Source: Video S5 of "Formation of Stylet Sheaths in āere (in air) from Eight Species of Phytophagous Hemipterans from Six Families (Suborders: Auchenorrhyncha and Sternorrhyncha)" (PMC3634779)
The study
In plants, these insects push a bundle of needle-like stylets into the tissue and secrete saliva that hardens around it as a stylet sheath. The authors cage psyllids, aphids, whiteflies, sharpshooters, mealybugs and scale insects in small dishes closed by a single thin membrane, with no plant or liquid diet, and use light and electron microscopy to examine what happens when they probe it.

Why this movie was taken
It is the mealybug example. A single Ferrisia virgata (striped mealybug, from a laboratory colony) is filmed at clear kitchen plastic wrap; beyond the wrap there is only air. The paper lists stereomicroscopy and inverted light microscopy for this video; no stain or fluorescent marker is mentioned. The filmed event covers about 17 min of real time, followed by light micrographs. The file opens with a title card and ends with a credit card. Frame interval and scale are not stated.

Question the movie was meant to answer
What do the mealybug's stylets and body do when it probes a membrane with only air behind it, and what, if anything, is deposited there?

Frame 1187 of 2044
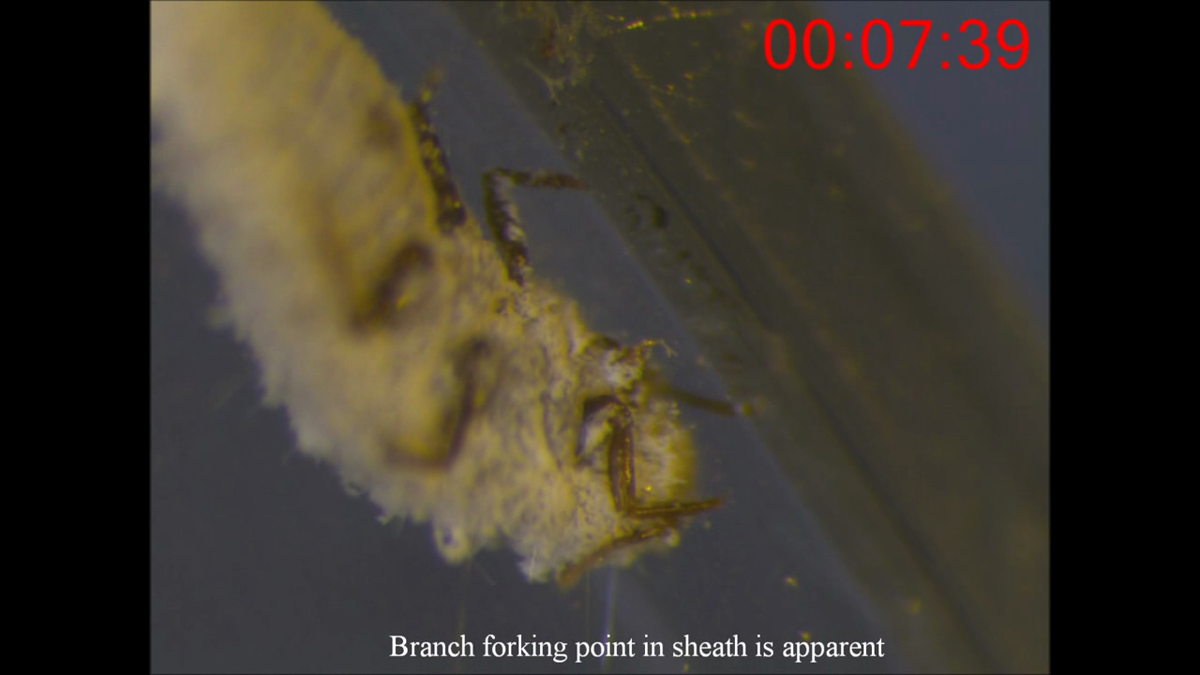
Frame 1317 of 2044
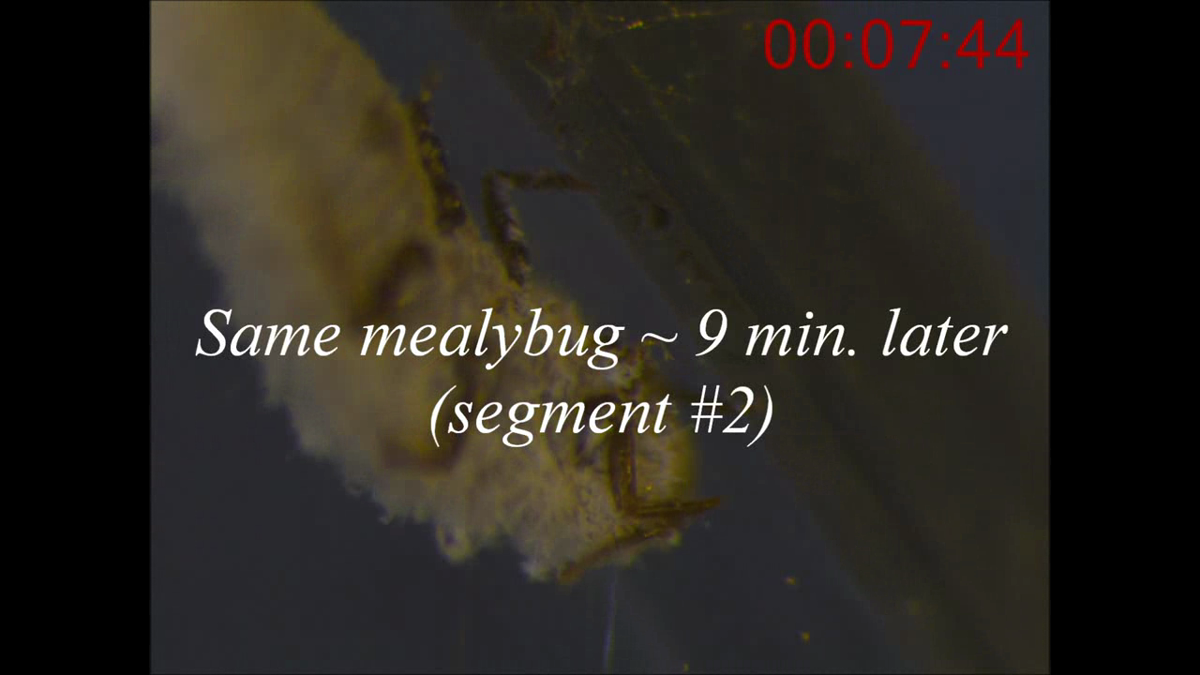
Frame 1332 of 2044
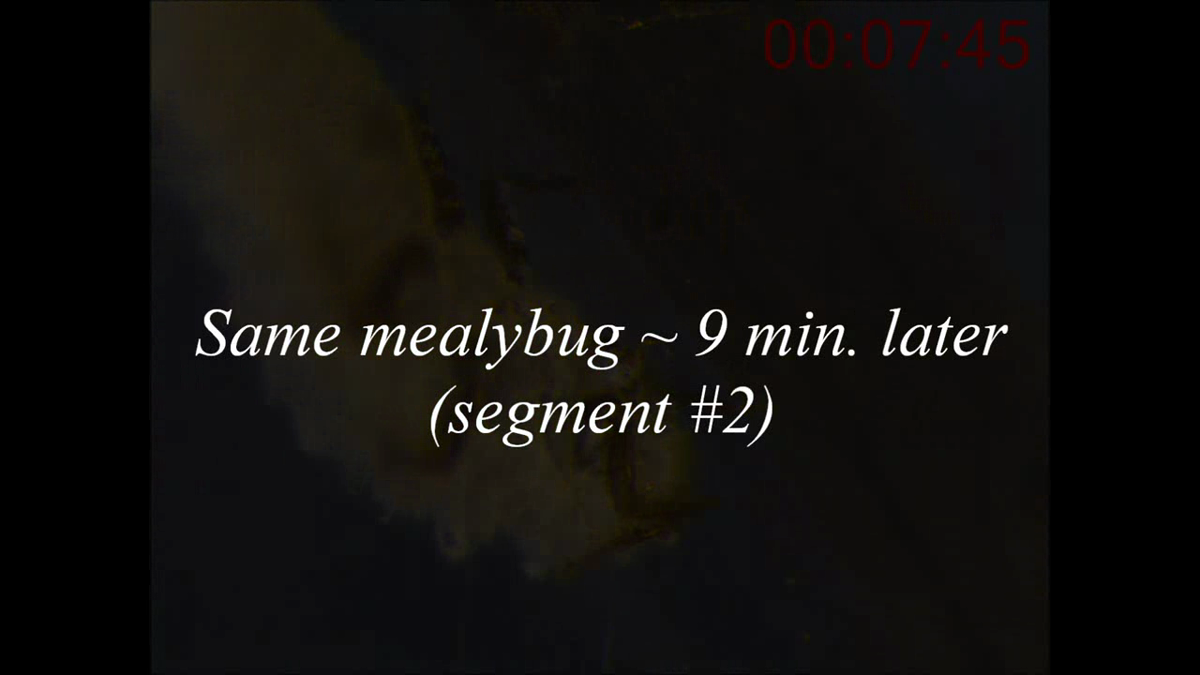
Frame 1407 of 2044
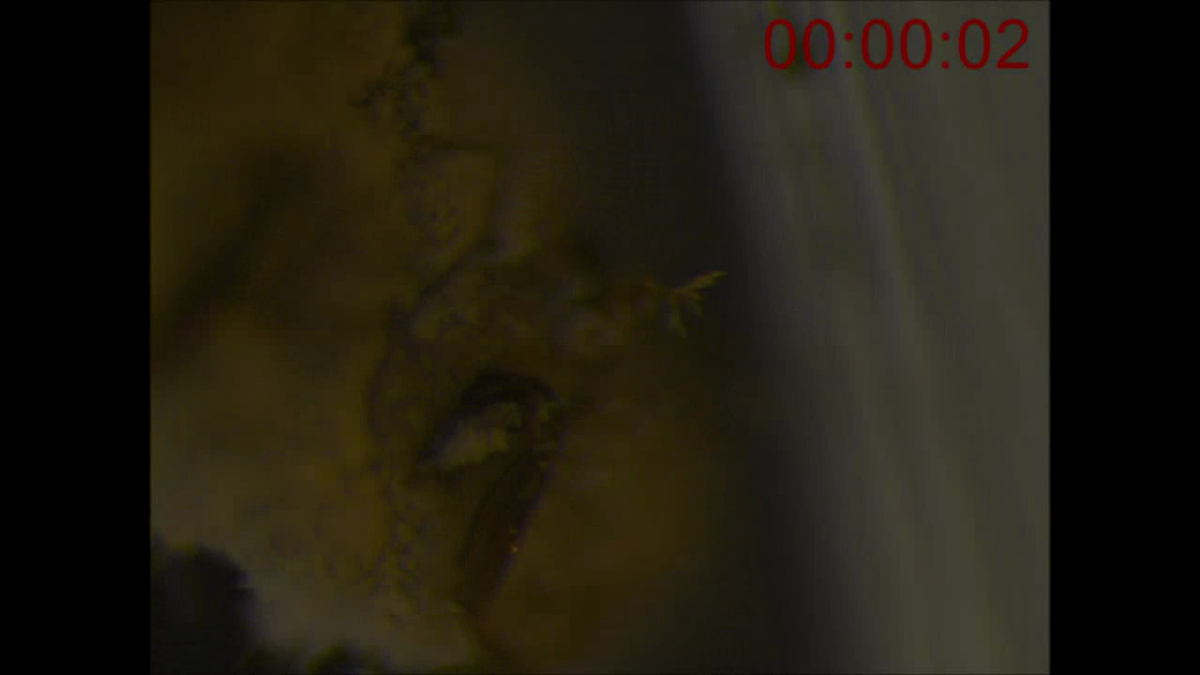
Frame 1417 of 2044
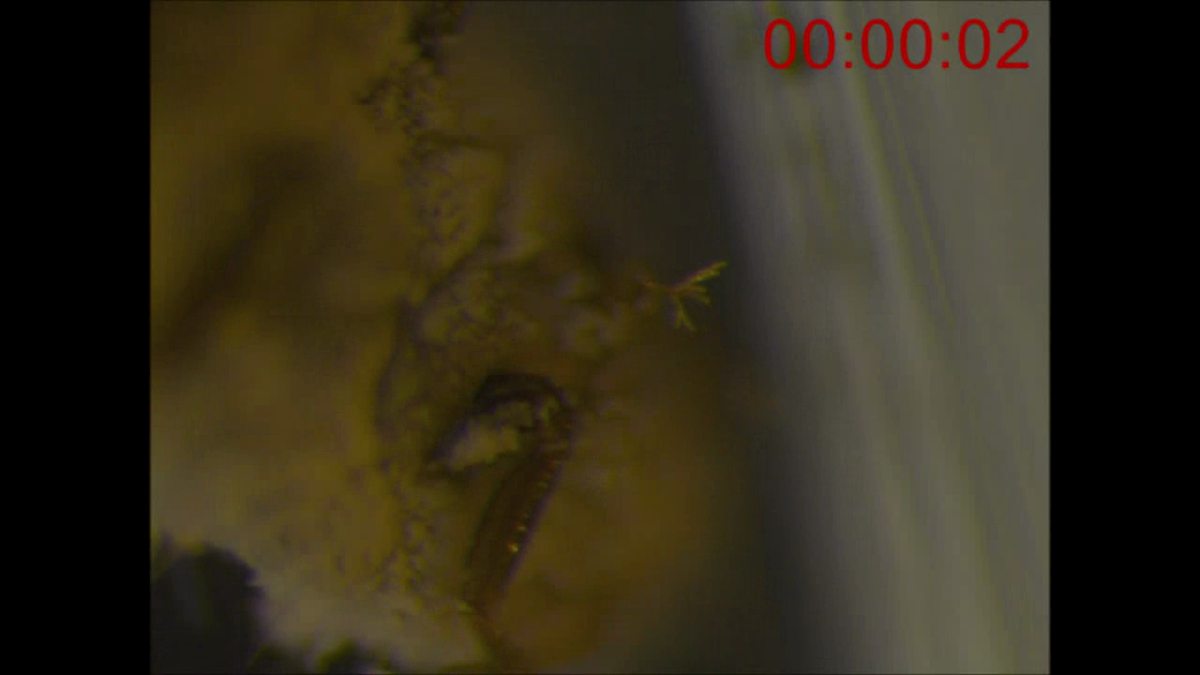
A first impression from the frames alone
The old branch hinges sharply aside but keeps its own fork. Between 00:06:56 and 00:07:38 the forked piece moves to a sharp angle to the inner stem, and it then only trembles. The prongs keep their shape. The coat therefore seems set at the tip yet able to hinge nearer the labium, where saliva is presumably no younger than that of the outer fork. Either the emptied, hollow coat kinks, or the emerging stylets break or soften the wall at their exit point. The exit mechanism matters in plants too, because a branching stylet bundle must get through its own set sheath wall.

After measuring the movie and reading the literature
A mealybug's forked saliva tube swings aside
In the one case filmed, the outer forked piece of a mealybug's saliva tube swung about 50 to 60 degrees aside from its stem, kept its fork and went on swaying there, but the film does not show what made it fold.

Missing tests first. The main part of the fold lies in a cut of about 42 seconds, the wall of the joint cannot be resolved, and there is one fold in one animal. My check on where the stylets were did not pass. The movement is therefore well supported; its cause is not.

A mealybug feeding in air builds a saliva tube around its stylets, draws them partly back and makes another branch. The first reader saw an old forked piece end at a sharp angle to its stem. That is real. In 12 frames sampled just before, the piece is in line with the stem (median -1 degree); in 18 sampled afterwards it stands 44-65 degrees aside (median 56). Of all 35 kept frames after the cut, 34 exceed 40 degrees. Membrane and debris stay still. The fork matches before and after far better than the sheath before it forked, but a mirrored template does nearly as well, so I can say that a fork of similar size persists, not that each prong is unchanged. The reader's 'only trembles' is too weak: the piece sways over 20 degrees together with its hinge, so the joint still moves.

Why it folded is open. An empty tube giving way beyond the retracted stylets is my preferred reading, at about 50%. The orange colour of the outer sheath did fall before the fold (10.6 and 10.3 to 7.4). Yet when the insect later walked off, stem and branches dimmed by similar amounts and the stem stayed redder. Colour therefore does not reliably report stylets, and I withdraw the claim that the hinge sits at the stylet tip. Tearing or softening by emerging stylets remains possible. The small droop at 06:56 (11-26 degrees) could be ordinary waving, which reached 34-37 degrees earlier in the other direction. The reader's idea of a set tip and weaker base is neither supported nor refuted.

Nine minutes later a forked branch stands at about 80 degrees beside newer ones. It looks like the same fork, but the template match is weak.

None of the five other movies clearly shows a branch being made, so repetition is untestable. The paper describes retraction to a branching point, and its Figure 3D appears to show this bent fork, without saying that the old piece moves. It reports pliable sheath on retraction in sharpshooters. The nearest other paper opened, on aphids, shows empty canals and side branches only in still form. What is left is a small, single addition.

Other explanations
(1) Emerging stylets tear or soften the wall and lever the branch aside: about 25%. For: the newer trunk leaves on the other side of the junction; psyllid sheaths in Fig 1C have slits. Against: no tear seen in the light micrograph, which is too coarse to decide. (2) Ordinary waving or stylet-driven bending of the sheath: about 15%. For: pre-fork bends reach 34-37 deg the other way, so the 11-26 deg droop is within this range. Against: those bends are curves near the labium; the later one is sharper, farther out, and lasts the whole clip. (3) Contact or body movement in the 42 s gap: about 8%, not excluded. (4) Camera motion or view change: about 2%; membrane and debris fixed, though rotation of the sheath in depth cannot be measured.

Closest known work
Nearest opened: PMC3634779 (source): same film, reports retraction to a branching point and sheath pliability on retraction in the sharpshooter. Left as new: the measured aside movement of one existing mealybug fork. PMC3462764 (opened, passages): aphid sheaths with empty canals after retraction, short side branches and widened canals in branched segments; static only. PMC5156713 (opened, passages): piercing and hardening of gel droplets and side branches; no moving branch. PMC3608565 and PMC4208817: seen in search listings only, not opened.

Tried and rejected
Stylet position from colour: control did not pass. Same fork in segment 2 by template: 0.81-0.86, mirror 0.78-0.84, barely above pre-fork 0.57-0.79, so identity rests on appearance. Watching the first fork form for a second event: crossfades and a pale spot near the lower prong leave it unresolved. Polar tracing failed at large radii. Autocorrelation gave no reliable rhythm. A faint spot near (676,342) was not read as a stylet tip. Tests that cannot be run: wall structure at the hinge, uncut film of the gap, stiffness, other animals.

